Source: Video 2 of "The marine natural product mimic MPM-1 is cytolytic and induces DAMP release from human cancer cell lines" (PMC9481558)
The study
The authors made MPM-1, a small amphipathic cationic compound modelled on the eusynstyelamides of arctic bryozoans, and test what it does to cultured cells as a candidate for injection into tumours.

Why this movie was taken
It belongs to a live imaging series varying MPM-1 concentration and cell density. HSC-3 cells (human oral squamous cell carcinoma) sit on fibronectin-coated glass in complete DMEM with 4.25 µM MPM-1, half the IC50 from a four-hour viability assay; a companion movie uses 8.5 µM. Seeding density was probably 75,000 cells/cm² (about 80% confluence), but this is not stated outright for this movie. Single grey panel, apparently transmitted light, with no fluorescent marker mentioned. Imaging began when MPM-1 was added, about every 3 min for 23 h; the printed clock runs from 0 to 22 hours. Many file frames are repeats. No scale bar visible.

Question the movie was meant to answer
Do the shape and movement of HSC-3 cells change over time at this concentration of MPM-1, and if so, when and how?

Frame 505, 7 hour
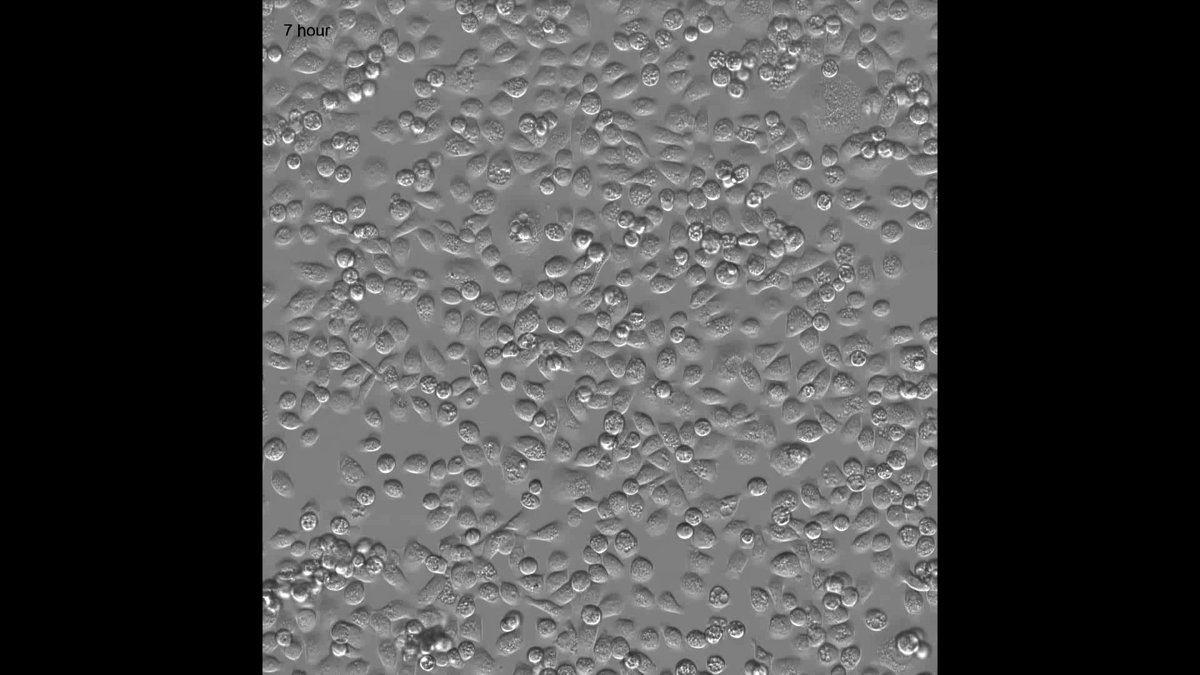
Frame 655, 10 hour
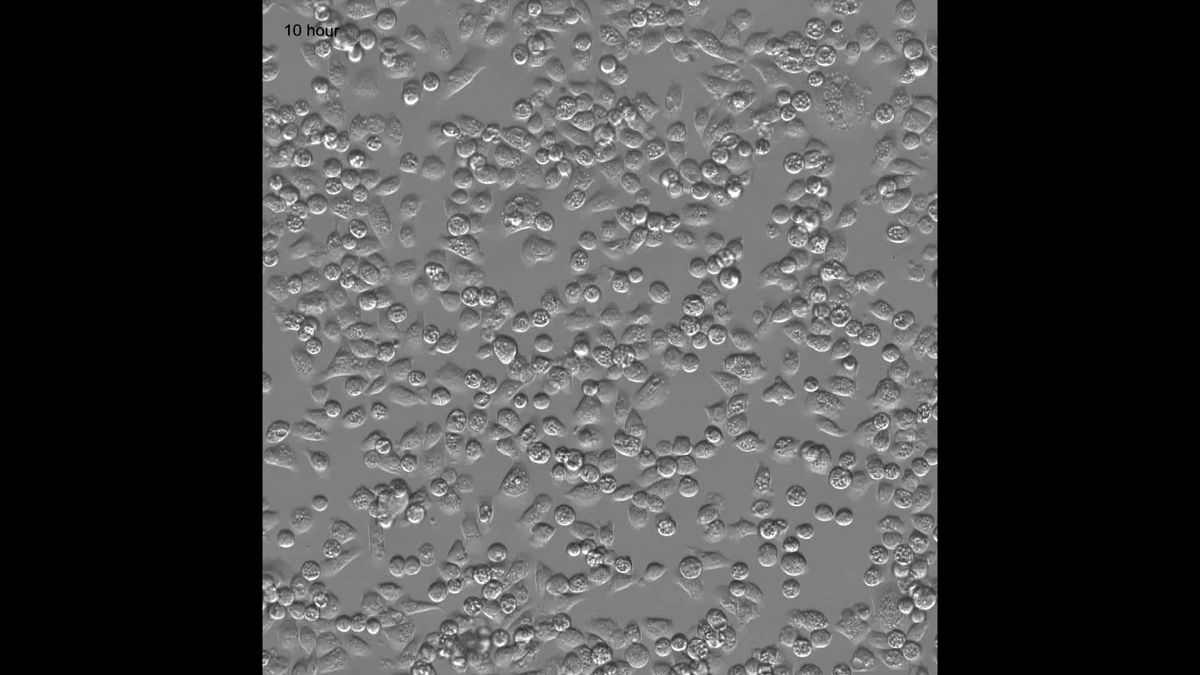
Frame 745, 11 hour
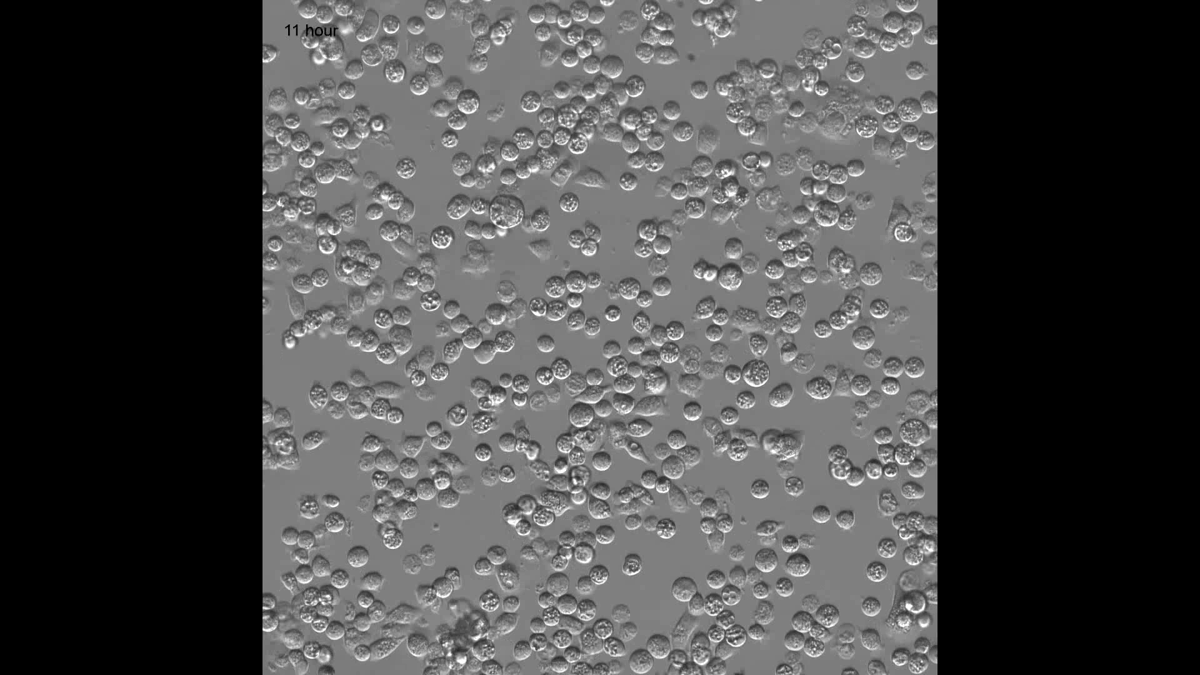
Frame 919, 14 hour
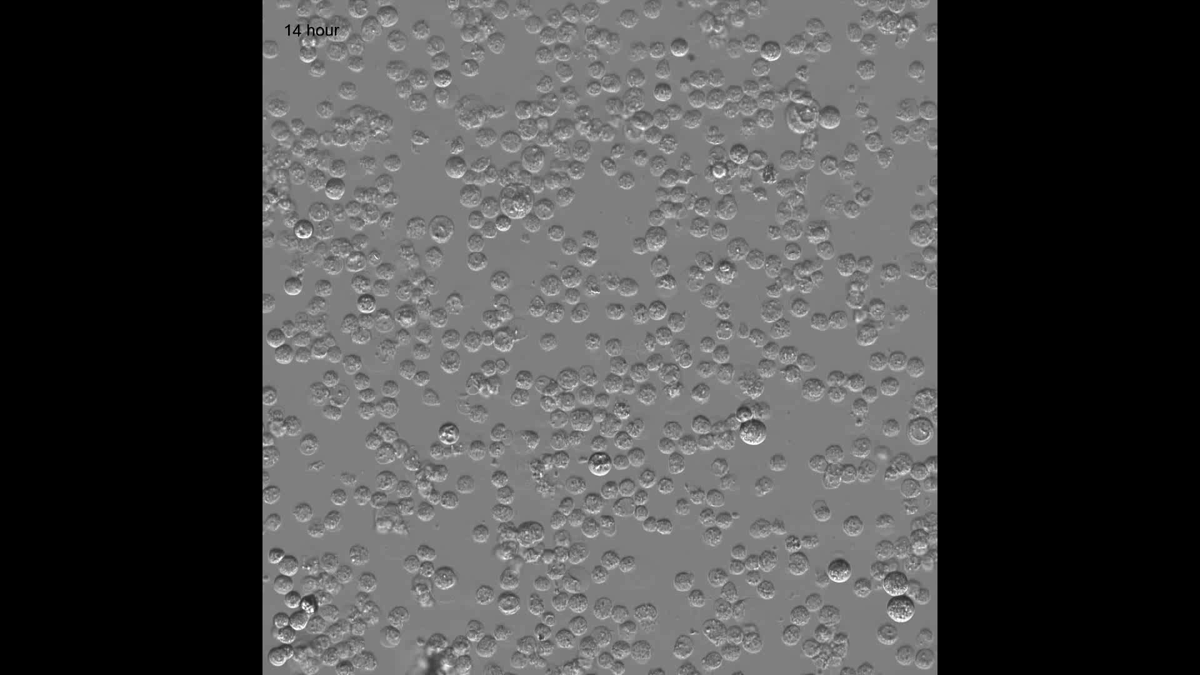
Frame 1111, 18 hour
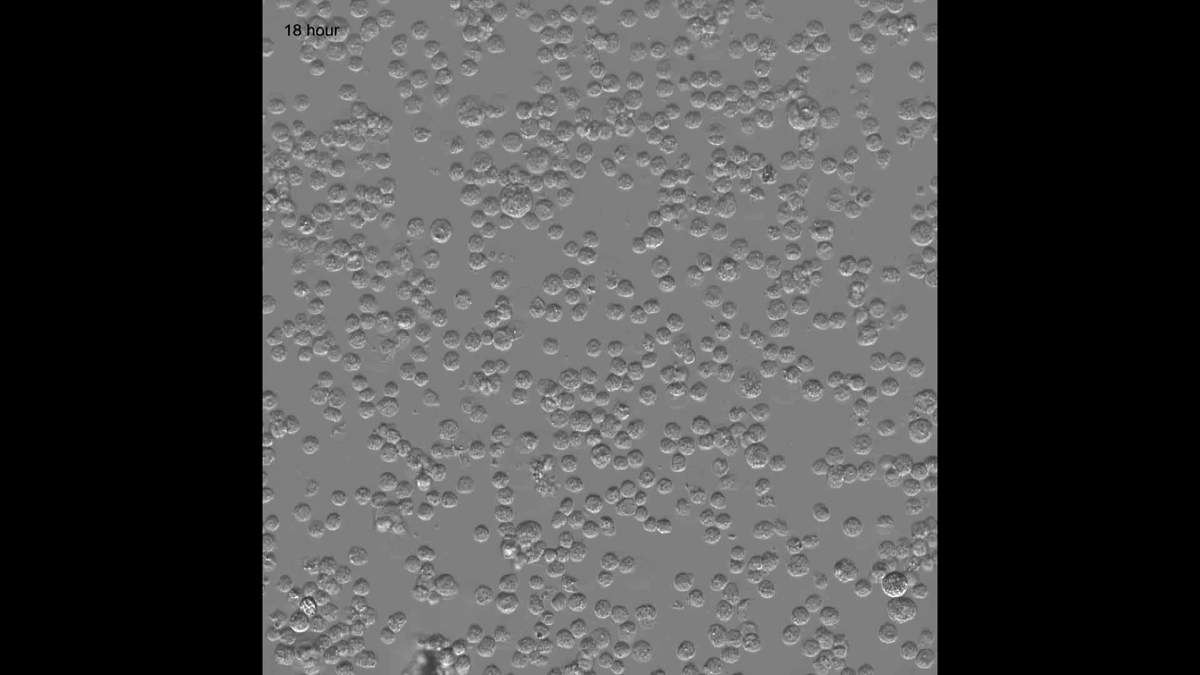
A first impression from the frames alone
A long motile phase ends in a near-synchronous collapse: spreading is lost at about 10 to 12 h and refractility at about 12 to 14 h. Frames: cells crawl and exchange neighbours for about ten hours. Nearly all then round within about two hours and pale within about two more. A gradual stochastic kill would give a long scatter of failures. This looks more like many cells crossing a shared threshold, with only a minor tail of holdouts. The dose is half the four-hour IC50, so that assay greatly understates the final effect. Inference: a slowly filling damage pool, such as lysosomal load, or a draining reserve, such as ATP or membrane repair capacity, could set a common clock. Medium exhaustion or phototoxicity could also synchronise cells. The companion movie at 8.5 µM reportedly runs the same order faster, which favours the compound.

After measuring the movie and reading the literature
Half the dose delays, then compresses, mass death
In one well at half the test dose, cancer cells stayed mostly spread for hours, drew in gradually between about 7 and 12 hours, and then the cells that could be followed (140 of about 535) nearly all lysed between 11.5 and 15 hours.

The part of the claim that fails comes first. HSC-3 cells in 4.25 µM MPM-1 do not lose spreading within two hours. Covered area declines over about 4.5-5 h, from about 7 to 11.8 h, with its midpoint near 10.2 h; movement slows by 6-7 h and granular, vacuolated cells are visible from about 3-4 h.

The later part holds. Of 140 cells tracked to a pale body, without any time window, 129 lost refractility between 11.5 and 15 h, 7 earlier and 4 later; the median was 13.3 h and the CV 0.09. A stricter rule gave 112 of 117. These are about a quarter of roughly 535 cells, and easily followed ones, so the claim covers them rather than the whole population. The population count does agree: half are gone at 13.2-13.4 h. The background is constant and pale cells sit beside refractile ones, so this is not focus or exposure.

The 8.5 µM movie runs in the same order: area midpoint 1.7 h, lysis at about 4.4 h, with 353 of 374 tracked cells paling at 3.5-5.5 h. The two clocks change labels at nearly the same frames, so the light schedule was probably shared while lysis moved nine hours. This points to the compound. Untreated cells are shown spread only to 6 h; light or medium at 10-14 h remains untested.

What sets the time is also untested. A constant risk from dosing is excluded by the narrow spread. Accumulation to a limit fits, but so do many small hits or a lag. A linear fill predicts a doubled delay at half dose; lysis is delayed threefold and rounding six- to sevenfold. Lysosomal swelling is plausible from the paper, but bafilomycin increases killing and the authors suspect another target. Neither size nor local density predicted death time, and neighbours die only slightly more alike than chance.

The paper already prints approximately 15 h to complete death at half IC50 and attributes it to molecules per cell. Delayed lysis and density effects are known for related agents. What remains new is modest: a lysis-time distribution, and the observation that dose shifts loss of spreading more than lysis. It rests on one well per dose, and Fig. 3 at 17 µM argues against a constant final interval. An untreated well filmed for 23 h and a timed washout would decide most of the rest.

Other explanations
1. Drug depletion by cells (inoculum effect). For: the authors saw faster death at lower density. Against, weakly: local density did not predict death time (rho 0.05-0.16, p 0.08-0.6; 93-303 cells per test), though a mixed drug need not act locally. Compatible with the main explanation; about 50% as contributor.
2. Phototoxicity or spent medium. Against: S1 lyses at about 4.4 h under a probably shared schedule; untreated cells are spread to 6 h. Nothing tests it at 10-14 h. About 12% as main cause.
3. Death spreading between neighbours. For: neighbours differ less than chance (S2 0.85 v 0.91 h, p=0.03, n=137; S1 0.40 v 0.44 h, p<0.001, n=365). Against: excess only about 7-8%, S1 has a field gradient (rho -0.32) that may explain it, no front seen. About 7%.
4. Focus or exposure artefact: rejected for the collapse; under 3%.

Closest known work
Nearest: PMC9481558 (opened), the source: same movies, dose and density dependence, approximately 15 h endpoint. Left as new: the measured lysis-time distribution and the separate timing of retraction and lysis at two doses. 
PMC4755540 (passages opened): LTX-401, vacuolation, compromised lysosomes, lysis; dose-dependent MTT kinetics (50% kill at 15 min at 108 µM, 50% survival at 2 h at 54 µM), not single cells. 
PMC10098121 (passages opened): sister compounds on HSC-3 imaged every 2 h; no synchrony analysis seen. 
PMC1968209 (passages opened): lysosomotropic detergent, weaker at high cell density; clonogenic. 
PMC2001630 (passages opened): inoculum effect for anticancer drugs; clonogenic. 
PMC4617161 (passages opened): single-cell lifetimes under yessotoxin, and IC50 depends on assay time; different toxin and cells. 
PMC4461398, PMC6298785 (abstract openings only): caspase threshold and fractional killing; LL37 absorption by E. coli.

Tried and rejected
Earlier 7.6-fold figure for rounding: it mixed baselines (first frames for S1, plateau for S2); with matched baselines it is about 6-7-fold. Time-windowed tracks: repeated without a window, same result. First round-cell detector failed on S1 because the shading direction differs (74 detections in the first frame); refitted at 30 degrees it found about 600. Size as predictor of death time: none (rho -0.08, p 0.34, n=137; 0.08, p 0.15, n=365). Local density: none. Focus or exposure artefact: rejected. Not done: counting vacuoles, hand-tracked validation, motility of untreated cells.

